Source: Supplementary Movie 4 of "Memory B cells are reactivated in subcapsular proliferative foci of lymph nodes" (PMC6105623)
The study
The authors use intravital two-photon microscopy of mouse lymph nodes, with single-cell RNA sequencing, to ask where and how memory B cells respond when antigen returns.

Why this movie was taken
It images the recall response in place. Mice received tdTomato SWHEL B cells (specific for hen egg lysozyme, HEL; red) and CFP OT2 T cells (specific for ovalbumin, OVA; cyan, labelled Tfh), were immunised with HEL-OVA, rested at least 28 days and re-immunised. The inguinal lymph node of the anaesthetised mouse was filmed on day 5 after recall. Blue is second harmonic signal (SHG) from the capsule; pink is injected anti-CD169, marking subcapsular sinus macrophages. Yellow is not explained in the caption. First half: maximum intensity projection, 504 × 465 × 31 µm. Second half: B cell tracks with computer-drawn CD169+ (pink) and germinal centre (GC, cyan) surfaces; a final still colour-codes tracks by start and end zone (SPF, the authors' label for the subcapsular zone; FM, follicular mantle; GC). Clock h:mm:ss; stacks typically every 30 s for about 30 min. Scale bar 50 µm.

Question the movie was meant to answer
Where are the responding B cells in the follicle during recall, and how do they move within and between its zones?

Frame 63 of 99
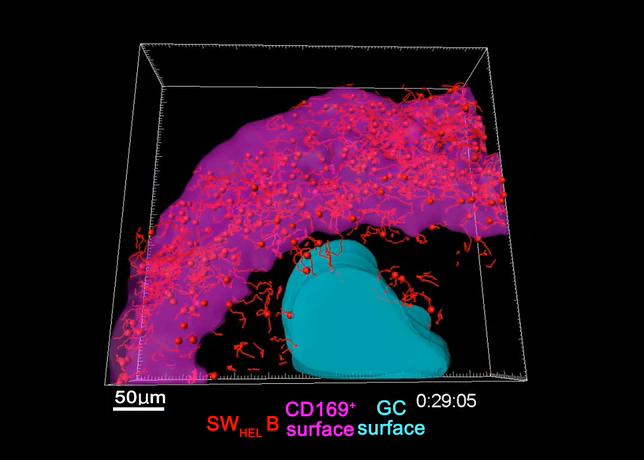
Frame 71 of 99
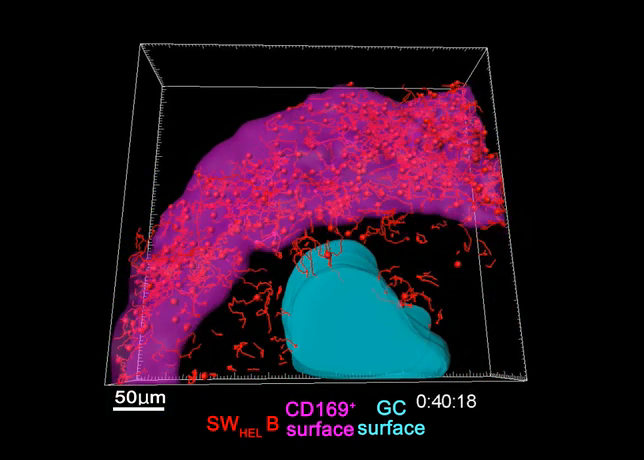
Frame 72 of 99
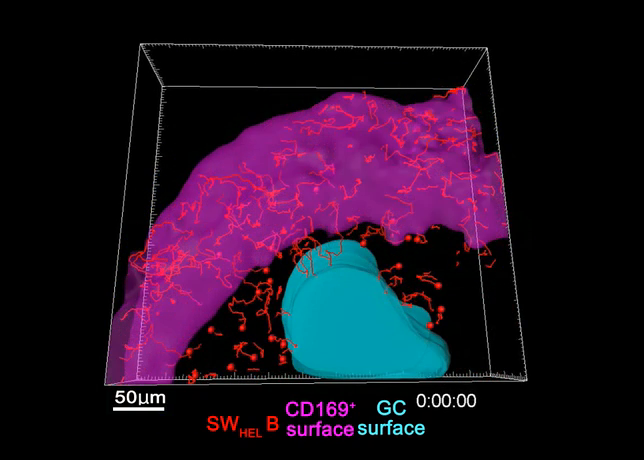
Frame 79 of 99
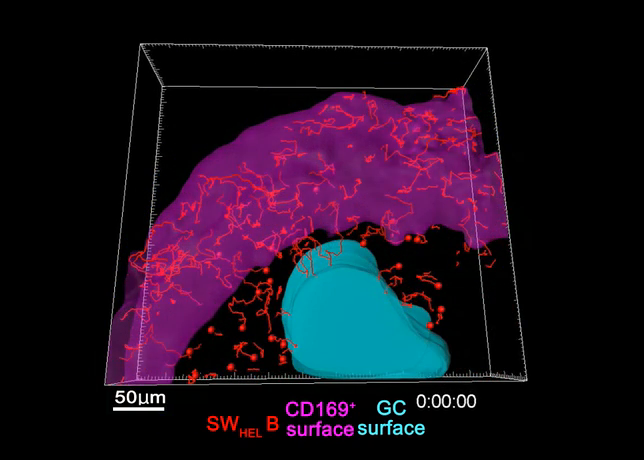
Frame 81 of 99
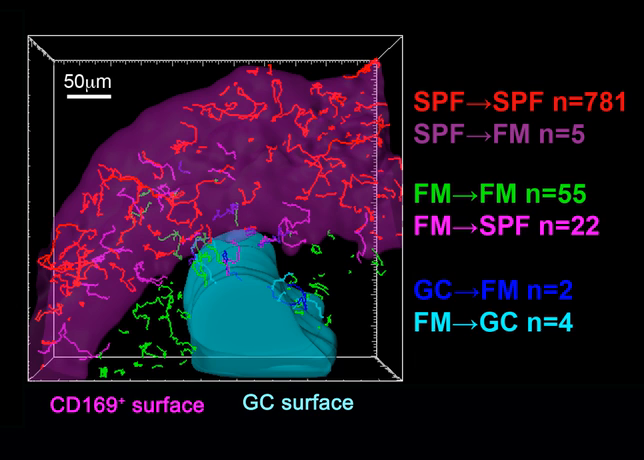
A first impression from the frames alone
The mantle runs a net loss toward the capsule that the listed tracks cannot replenish. The frame lists 81 tracks starting in the mantle (55 stay, 22 to subcapsular zone, 4 to germinal centre) and 62 ending there (55 plus 5 from the subcapsular zone and 2 from the germinal centre). The listed flows therefore do not balance: the mantle loses 19 tracks, 17 of them net to the subcapsular zone. Inference: if real, the mantle would drain within hours unless cells arrive from outside the slice, from blood or interfollicular areas, or from germinal centre exits that were not tracked. The visible mantle thins over the same 40 minutes (frames 1-29), which fits a drain but also a depth shift. The drawn CD169+ margin mostly recedes over time; by itself that should turn subcapsular cells into mantle cells, the opposite of the observed bias. Against it, most outward tracks are drawn over the CD169+ zone, so depth classification could create them.

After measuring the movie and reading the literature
Net outward flow of mantle B cells unproven
In one 40-minute clip, 22 B cell tracks are labelled as going from the follicle mantle to the zone under the lymph node capsule and 5 as going back, but the border between the zones moves and depth is hidden, so the movie cannot show whether the mantle really feeds that zone.

The needed test, one fixed three-dimensional border applied to every track, cannot be run on this rendered movie. What follows narrows the claim without settling it.

The arithmetic is right. In one clip, 22 tracks are labelled mantle to subcapsular and 5 the reverse, leaving the mantle 19 tracks short. The paper prints these counts in Fig. 3b and stresses confinement.

The mantle does lose visible B cells: 20.5 red objects fall to 8.1 in a fixed mask, at every threshold, in raw cells and spheres alike. The loss is nearly complete by 14 minutes and then stops, so draining within hours is not supported.

Three results favour a real outward bias. T cells in the same mantle mask stay at about 7.3 while B cells fall. Subcapsular red area rises 7-8% late in the clip (both). Linked spheres give 3 outward and 0 inward against the moving edge.

Others go against it. In the lower-left zone, next to the main loss, subcapsular red does not rise. Linked spheres give 2 crossings each way against a fixed edge and no mean step toward the capsule, though this test has low power. The germinal centre's red area falls to 0.63 by frames 18-23, and it shifts while the capsule is held in place, so deep tissue or its signal is changing. Its frame-to-frame changes do not follow the mantle's, which weakens a shared cause.

The classification is also weak. The Methods build the subcapsular surface partly from the B cells clustered there. Contrary to the first reader, its lower-left margin advances into the mantle and then snaps back in one frame. That motion alone would relabel at most 5 stationary cells outward against 2 inward, and after the snap 0 against 2-4, so it cannot produce 22 v 5. More telling, 12 of 15 to 18 of 20 outward pieces, depending on colour limits, lie wholly over the projected subcapsular zone. Their crossing must be in depth or relative to another border, neither visible here.

I put assignment and tracking effects at about 55% and real net migration at about 25%; both are inference. Movie 6 shows no steady thinning, and no opened movie has zone-coded tracks. The nearest paper opened, PMC9072412, shows traffic to the subcapsular sinus and back in a primary response. Only a net bias during recall would be new, from one mouse and one clip. The authors could test it by reclassifying their tracks with a fixed border and an exclusion strip.

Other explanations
1) Real net migration from mantle to SPF (about 25%). For: 22 v 5; mantle B cells fall while mantle Tfh do not; subcapsular red rises overall. Against: no rise in the lower-left zone beside the main loss; loss stops after about 14 min; no net outward step in resolvable tracks; one mouse, one clip.
2) Chance or repeated counting of fragments (about 15%). For: 27 events, independence unknown. Against: p = 0.0015 if independent.
3) Other, including mantle cells moving sideways or deeper out of the slice (about 5%). Many linked mantle tracks end inside the mantle (25 of 29 starting there stay FM), but broken links do the same.
Contributing, not separable: tracks seeded at the start (13 of 29 linked mantle tracks start in frame 43); raw cells are also commonest then. Bleaching alone is unlikely: SPF red median 237 to 228.

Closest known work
PMC6105623 (source; passages opened): same counts, read as confinement. PMC9072412 (passages opened): primary response, day 8; GC-derived B cells move to the subcapsular sinus guided by S1P and some return by CCR7/CCL21. Same: follicle-to-sinus traffic and return. Differs: not recall, GC-derived, no mantle balance. What would be left as new is only a net mantle-to-SPF bias in recall, which is unproven. PMC6049032 (abstract only): tracking limits and imaging artefacts in general.

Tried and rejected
My first filing called this an artefact at 75%; a check did not support that strength. The earlier Tfh fall (17.5 to about 12) pooled mantle and GC; in the mantle alone Tfh are flat. Lateral border motion as the main cause: rejected (5 v 2 at most). Missed spheres as the cause of thinning: rejected. Lateral capsule drift: 0-0.2 px to frame 25, 2.3 px at frame 29. A red gain 45-60 px inside the lower-left margin (17.6% to 33%) is not matched by total lower-left area. Sphere linking: few crossings, low power, no injected-drift control. The t0 surface warp has IoU 0.96 (SPF) and 0.87 (GC), so offsets of a few px are not meaningful.

